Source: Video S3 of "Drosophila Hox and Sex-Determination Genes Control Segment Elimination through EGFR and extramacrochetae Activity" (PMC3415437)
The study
The authors film living Drosophila pupae to learn how the posterior abdominal segments (A6, A7, A8) develop in males and females, and test the roles of Hox genes, sex-determination genes and signalling. The pupal abdomen contains large larval epidermal cells and small histoblasts, the precursors of the adult epidermis.

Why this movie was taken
It is part of the basic description of otherwise normal males, with no experimental perturbation. It continues an earlier movie (Video S2). Genotype His2A-RFP/en-Gal4 UAS-GFP. Green: GFP in engrailed-expressing cells, marking posterior compartments. Red: nuclei (histone-RFP); macrophages or hemocytes also give a strong red signal and can hide histoblasts. Single panel; posterior is at the top, where the genitalia lie. Segments are not labelled in the frames. Confocal maximum projections, one every 10 min, about 36 to 50 h after puparium formation (staging approximate; 77 frames at 10 min would be nearer 13 h). Capture settings varied between movies, so left-right handedness may be inverted. No scale given.

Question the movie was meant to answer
What happens to the posterior abdominal segments and their cells in the male pupa during this period?

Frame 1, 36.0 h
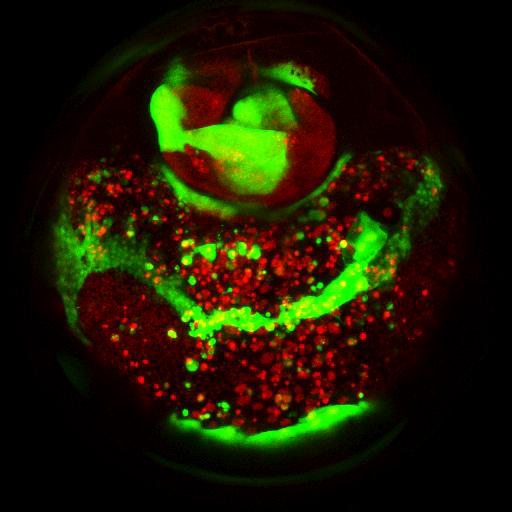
The posterior abdomen of this male pupa is midway through rebuilding its epidermis. Normally, large polyploid larval cells are extruded and engulfed by macrophages while small diploid histoblasts spread from lateral nests to replace them. Adult males normally lack a visible A7 segment, and A8 contributes to the genitalia, which rotate during pupal life. The movie asks how these segments change shape and what becomes of their cells; engrailed-driven GFP marks posterior compartments as landmarks.

Replacement is under way but unfinished. The central posterior compartment still forms a strongly GFP-positive band, whose blocky outline and widely spaced nuclei suggest persisting larval cells. Toward its flanks it joins weaker, finely textured GFP territory, probably advancing histoblasts; the smooth, dim histone-RFP field beside it may be anterior-compartment histoblasts. Between this band and the genitalia lie rounded, separated GFP-positive cells or fragments, perhaps a larval posterior compartment breaking up. Numerous bright histone-RFP bodies, many likely hemocytes, crowd the area and may hide histoblasts.

An engrailed-positive arc borders the genitalia, probably A8-derived, and another band lies farther anterior. The genital domains sit asymmetrically about the midline, consistent with incomplete rotation, though one frame cannot show it. Segment identities remain provisional.

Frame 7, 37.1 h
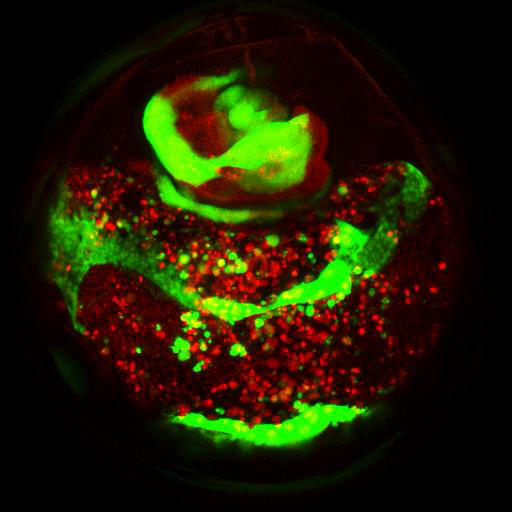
The male genitalia are rotating while the larval epidermis in front of them continues to disappear. The engrailed-positive genital domains shift in the same sense around the plate: the flank domain descends toward the abdomen while the opposite end of the central domain rises. This partial turn supports the earlier suspicion of incomplete rotation. The bordering arc becomes lopsided, fading along one arm, perhaps because A8 tissue moves with the genitalia or leaves the imaged surface.

The central posterior-compartment band shortens from both ends and thins to a narrow neck near the midline, as expected if larval cells are being extruded. The finely textured GFP-positive tissue, probably histoblasts, keeps contact with its retreating ends and extends toward the midline. GFP-positive bodies gather and spread anterior to the band; they are probably extruded larval fragments or hemocytes carrying engulfed GFP, though engulfment itself is not resolved. The row of rounded GFP-positive cells nearer the genitalia also scatters, supporting breakdown of a more posterior larval compartment.

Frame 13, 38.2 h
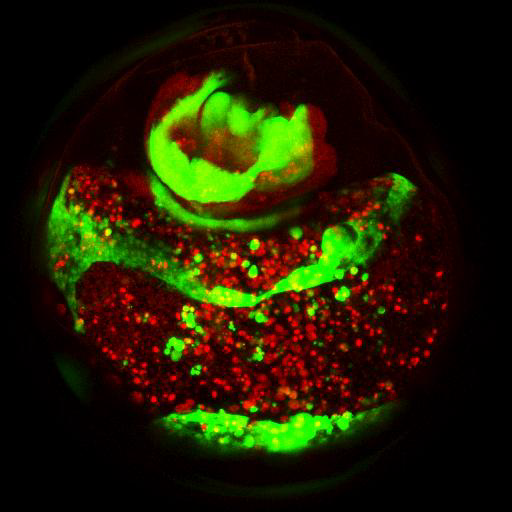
The genitalia keep turning in the same sense, though already more slowly: the flank engrailed domain swings onto the side facing the abdomen, carrying its narrow junction with the neighbouring domain along. The bright part of the bordering arc also extends that way, favouring the idea that A8-derived tissue moves with the plate, perhaps more slowly, over its loss from the imaged surface.

The territory between the genitalia and the central posterior compartment is shortening along the body axis, by about a fifth within this hour at the midline. The arc moves toward the band, while the band flattens and its still-larval flank shifts toward the arc. The territory on the band's other side lengthens at that flank and hardly changes at the midline, so the abdomen is not contracting as a whole. If the shrinking territory is A7, this may be an early stage of its loss. Tissue sliding beneath the genitalia could contribute, as could posteriorly directed migration of larval cells, known from earlier stages in more anterior segments (PMC3314956).

Larval clearance continues unevenly. The band's midline neck holds, but at one flank an angular GFP-positive patch becomes a smooth, rounded body with a dark hollow beside it, probably a larval cell delaminating. The next anterior band, largely continuous before, becomes ragged and breaks into rounded bodies, suggesting its larval cells are now being extruded too.

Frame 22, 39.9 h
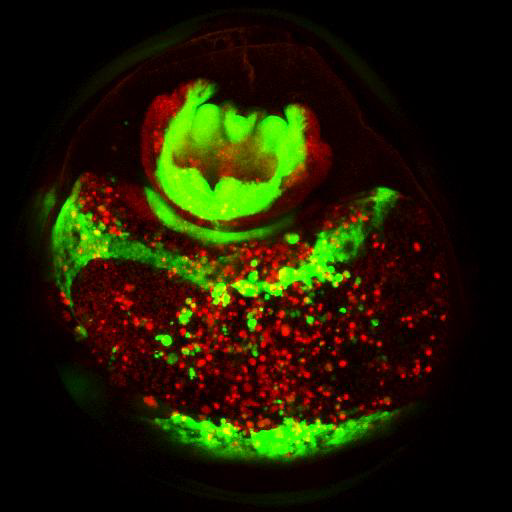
The male genitalia are approaching their final orientation while the last larval cells of the central posterior compartment break apart. The genital plate keeps turning in the same sense, but most of the turn falls before about 39 h and then slows. Its engrailed domains now sit almost symmetrically about the midline, as expected near the end of rotation, although a pause cannot be excluded.

The larval band stays continuous until about 39 h, then opens near its former midline neck and splits into ragged clumps and rounded GFP-positive bodies, consistent with several cells being extruded in quick succession. The rounded flank cell collapses early, supporting delamination, and fainter, finely textured GFP tissue, probably histoblasts, now occupies that side. Hemocytes hide whether the two histoblast fronts have met.

The bordering arc and this compartment move toward each other, further narrowing the presumed A7. Histoblast spreading, tissue contraction or sliding beneath the genitalia could each contribute. The next anterior band keeps a compact larval-like core between more finely textured flanks.

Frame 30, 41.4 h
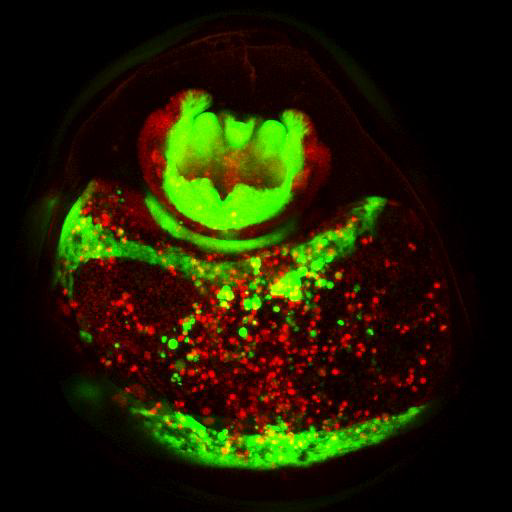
The male genitalia are creeping through the last part of their rotation, while the epidermis in front of them loses most of its remaining larval posterior-compartment cells. The plate's engrailed domains turn only about 6° in this interval, against about 30° in the first hour of the movie. The neighbouring abdomen hardly turns with them, so this is a real, decelerating rotation rather than a finished one.

The central compartment's larval remnants fragment progressively from the midline outward. By about 40.7 h the midline clump has pulled away and broken into rounded GFP-positive bodies, leaving one compact cluster to the side, and the adjoining flank becomes beaded. Dimmer, finely textured GFP tissue, probably histoblasts, extends beneath the bordering arc toward that cluster, but hemocytes still hide whether the two fronts have joined.

The presumed A7 narrows further as this tissue closes on the arc; at the midline only about a quarter of the starting distance is left. The whole abdomen also shifts anteriorly, so only the shrinking gap is evidence of tissue loss or sliding.

In the next anterior band, the compact larval-like core breaks up from about 40.5 h and takes on a finer, perforated texture, consistent with histoblast replacement there too.

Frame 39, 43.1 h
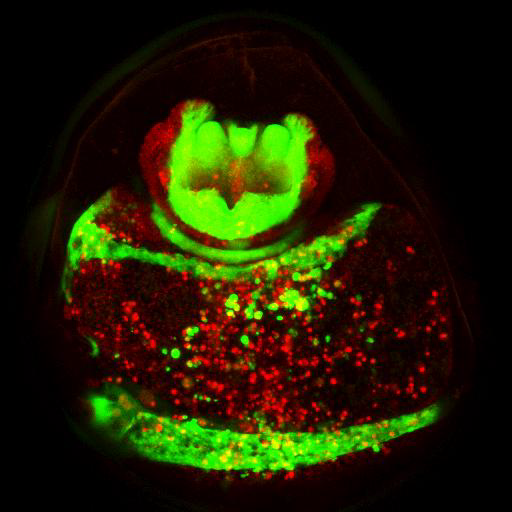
The posterior compartment nearest the genitalia now looks like a nearly continuous histoblast epithelium, cleared of most larval cells. Its finely textured GFP-positive tissue runs from flank to flank just in front of the bordering arc, and the beaded flank becomes smoother. The two histoblast fronts have therefore probably met, though hemocytes still cover part of the midline. The last compact larval cluster gradually separates from this tissue and loosens into rounded bodies. Several overlap with histone-RFP, consistent with hemocytes carrying larval remains, although overlap in a projection does not prove engulfment.

The presumed A7 is almost gone at the midline, where the new band nearly touches the arc, but persists as a wedge at one flank. The genitalia still turn in the same sense, but only by about 4°, so their rotation is dying away gradually as the gap closes.

The next anterior band becomes more even as several gaps fill, probably with histoblasts. Beside one end, a GFP-positive patch with large nuclei brightens from about 42.3 h; these are probably surviving larval cells brought into view by tissue movement.

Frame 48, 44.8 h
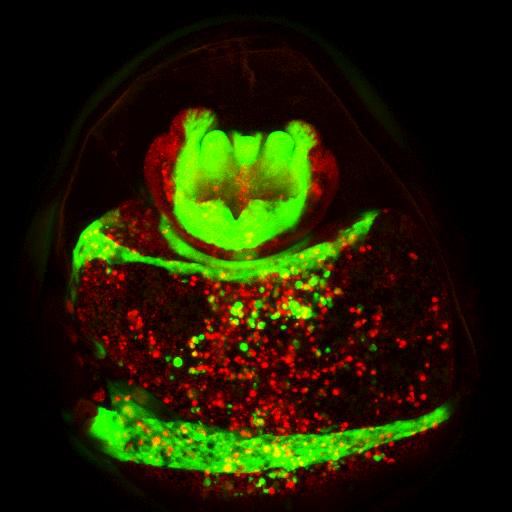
The posterior-compartment histoblasts just in front of the genitalia are drawing into a narrower strip and now abut the bordering arc. From about 43.8 h the last dark gap at the midline closes and the strip thins gradually, on both sides of the midline. The genitalia and arc advance slightly toward this strip and turn only about 2° more, so A7 narrowing and rotation are both nearly finished and this male alone does not separate them. Tissue contraction or folding beneath the plate could explain the closure; I see no A7 cells being extruded, though a projection could hide it.

In the next anterior band, one flank closes a gap. The textured histoblast sheet reaches a bright GFP-positive patch by about 44.2 h, erasing the seam between them, while dimmer, large-nucleated cells, probably larval, are confined to a wedge beside the junction. Two histoblast populations may be joining there.

Many rounded GFP-positive remnants persist and drift together, but they are losing signal, typically about a fifth in this interval. Clearance of debris has therefore begun, but lags well behind loss of larval cells from the epithelium.

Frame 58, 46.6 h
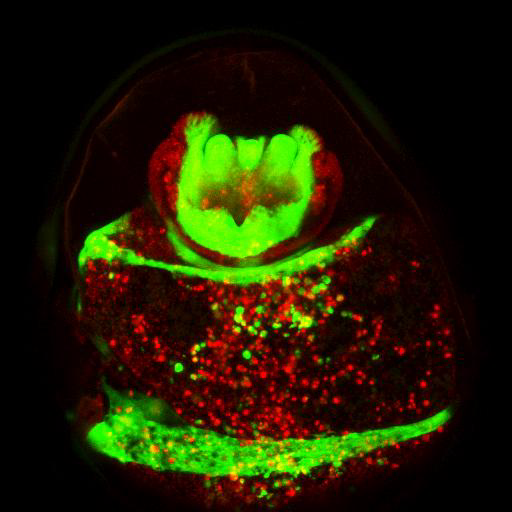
The last of the presumed A7 is still being drawn in against the genitalia, but slowly. The posterior-compartment strip in front of it thins further and grows smoother, most clearly at the flank away from the remaining A7 wedge, which itself shrinks slightly. Strip and arc merge at the midline, so less of the arc stays visible, although its exposed part keeps its brightness. Either the strip overlaps the arc or A8-derived tissue tucks beneath it; a projection cannot show which. The spacing between this strip and the next anterior band hardly changes, so the shortening is local to A7 rather than a general contraction of the abdomen. The genitalia now hold their orientation to within about 1° and only drift with the body.

In the next anterior band, the bright flank patch gradually merges into the textured sheet, supporting the joining of two histoblast populations. The dim wedge beside it keeps its large nuclei, so these probable larval cells outlast most of their neighbours. GFP-positive remnants keep their relative positions but go on dimming, again typically by about a fifth, while the hemocytes' histone-RFP stays nearly constant. This suggests gradual degradation over many hours rather than general fading.

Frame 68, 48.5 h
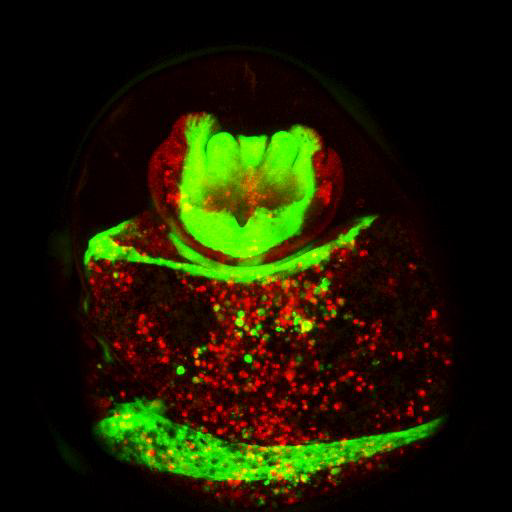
The last probable larval posterior-compartment cells beside the next anterior band are now leaving the epithelium. Their dim GFP-positive wedge, with its large nucleus, contracts slowly toward the band from 46.6 to about 48.1 h. It then collapses within the next 20 min or so into a ragged, beaded fringe along the histoblast sheet. Slow shrinkage followed by abrupt break-up fits apical constriction and then extrusion and fragmentation, as described for larval epidermal cells elsewhere in the abdomen, although neither apoptosis nor engulfment is resolved here. The adjoining histoblast sheet stays continuous, so the larval cells are probably lost without opening a gap.

Near the genitalia little changes. The posterior-compartment strip stays pressed against the bordering arc, and the flank wedge of presumed A7 persists, so its loss has slowed nearly to a stop. The genitalia keep their orientation. Some GFP-positive remnants in front of the strip become smaller or dimmer, consistent with gradual degradation, while others persist.

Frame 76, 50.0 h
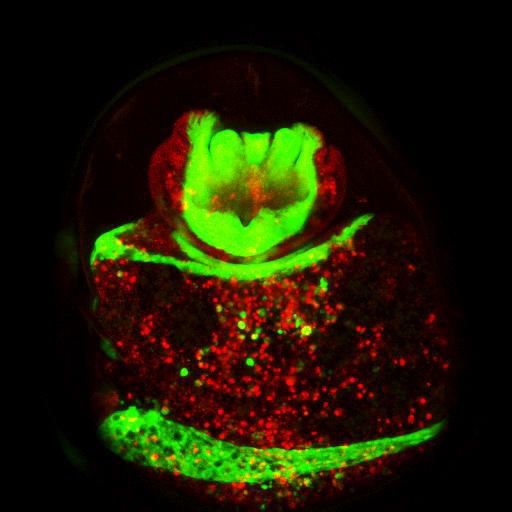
The larval cells' exit from the next anterior band is being finished, and the histoblast sheet is left with a clean margin. The ragged fringe shrinks to a few beads by about 49.3 h, and these then separate, fade or disappear by 50.0 h. Beside them the sheet's edge rounds up without a lasting gap. This supports extrusion and fragmentation of the larval wedge, with the debris probably engulfed, although no uptake is visible. Within this flank, rounded GFP-poor spaces sharpen; they could be nuclei or underlying hemocytes.

Near the genitalia the tissue has nearly reached a steady state. The posterior-compartment strip stays against the bordering arc, the flank wedge of presumed A7 remains, and the plate does not turn. Presumed A7 thus ends the movie almost eliminated at the midline but incompletely at one flank, and its identity and the fate of its cells remain unresolved here. One irregular GFP-positive remnant in front of the strip shrinks, while several round ones persist, so debris clearance outlasts the movie.

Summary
The pupal abdomen replaces its epidermis by losing large larval cells as small histoblasts spread over the surface; engrailed-driven GFP marks the posterior compartments of both. The genitalia turned by about 30° in the first hour, then decelerated smoothly. About 8° of turn remained at 41.4 h, and they settled in a symmetric orientation by about 45 h. Meanwhile larval cells of the posterior compartment in front of them rounded up and broke apart (about 38 to 43 h), and finely textured, probably histoblast, tissue replaced them. The next anterior compartment followed a similar course from about 38 h. Its last probable larval wedge contracted slowly, then collapsed at about 48.1 to 48.5 h. The territory between the first compartment and the arc bordering the genitalia, presumed to include A7, lost about three quarters of its midline length by 41.4 h and closed by about 44.8 h. The territory on the other side of that compartment lengthened. A wedge remained at one flank at 50 h. Rounded GFP-positive remnants, some overlapping histone-RFP, dimmed slowly and several persisted, suggesting gradual clearance by hemocytes.

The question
The movie answers partly. The presumed A7 territory is progressively almost eliminated at the midline as the compartment in front of it closes on the genitalia (compare 36.0, 38.2, 43.1 and 46.6 h). That compartment is probably A6 posterior: the authors describe A6p reaching the genitalia in Video S12, another normal male of this genotype. A8-derived tissue probably forms the bordering arc. The presumed A6 ends with a continuous histoblast strip (43.1 to 50.0 h). Larval posterior-compartment cells clearly disappear, in a manner that fits extrusion. The fate of A7 histoblasts is not resolved here; folding beneath the plate and contraction remain possible. In Video S10, where A7 histoblasts are labelled, their band thins, and the authors report delamination, so this probably happens here too. Segments are unlabelled, anterior compartments lack GFP, and hemocytes hide cells in the projection.

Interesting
1. A7 narrowing and genital rotation slow down together, so this male alone cannot show whether one drives the other. In Video S12 the genitalia are upright from the start and barely turn, yet the gap shrinks by roughly two thirds. In the emc mutant of Video S13 the genitalia are upright, yet A7 remains. Ongoing rotation is therefore probably not needed, and reaching the rotated position is not sufficient, though earlier turning could help. Confidence is moderate. Blocking rotation, for example with Myosin 1D or JNK-pathway perturbation, while imaging junctions in depth would test this.

2. The two flanks differ. One has more textured tissue at 36 h yet keeps the A7 wedge at 50 h, while larval cells of the presumed A6 persist longer on the other. In the more symmetrically mounted male of Video S12 a gap remains on both flanks, which favours tilt in mounting over directional drag from rotation. Confidence is low. Several pupae should be compared, including ones with reversed rotation.

3. The last larval wedge shrinks slowly, then fragments within about 20 min, without a lasting gap. Neighbouring histoblasts may trigger or squeeze out the final cells. Confidence is high for the sequence and low for the cause. Caspase and myosin reporters, with laser ablation of adjacent histoblasts, would test it.

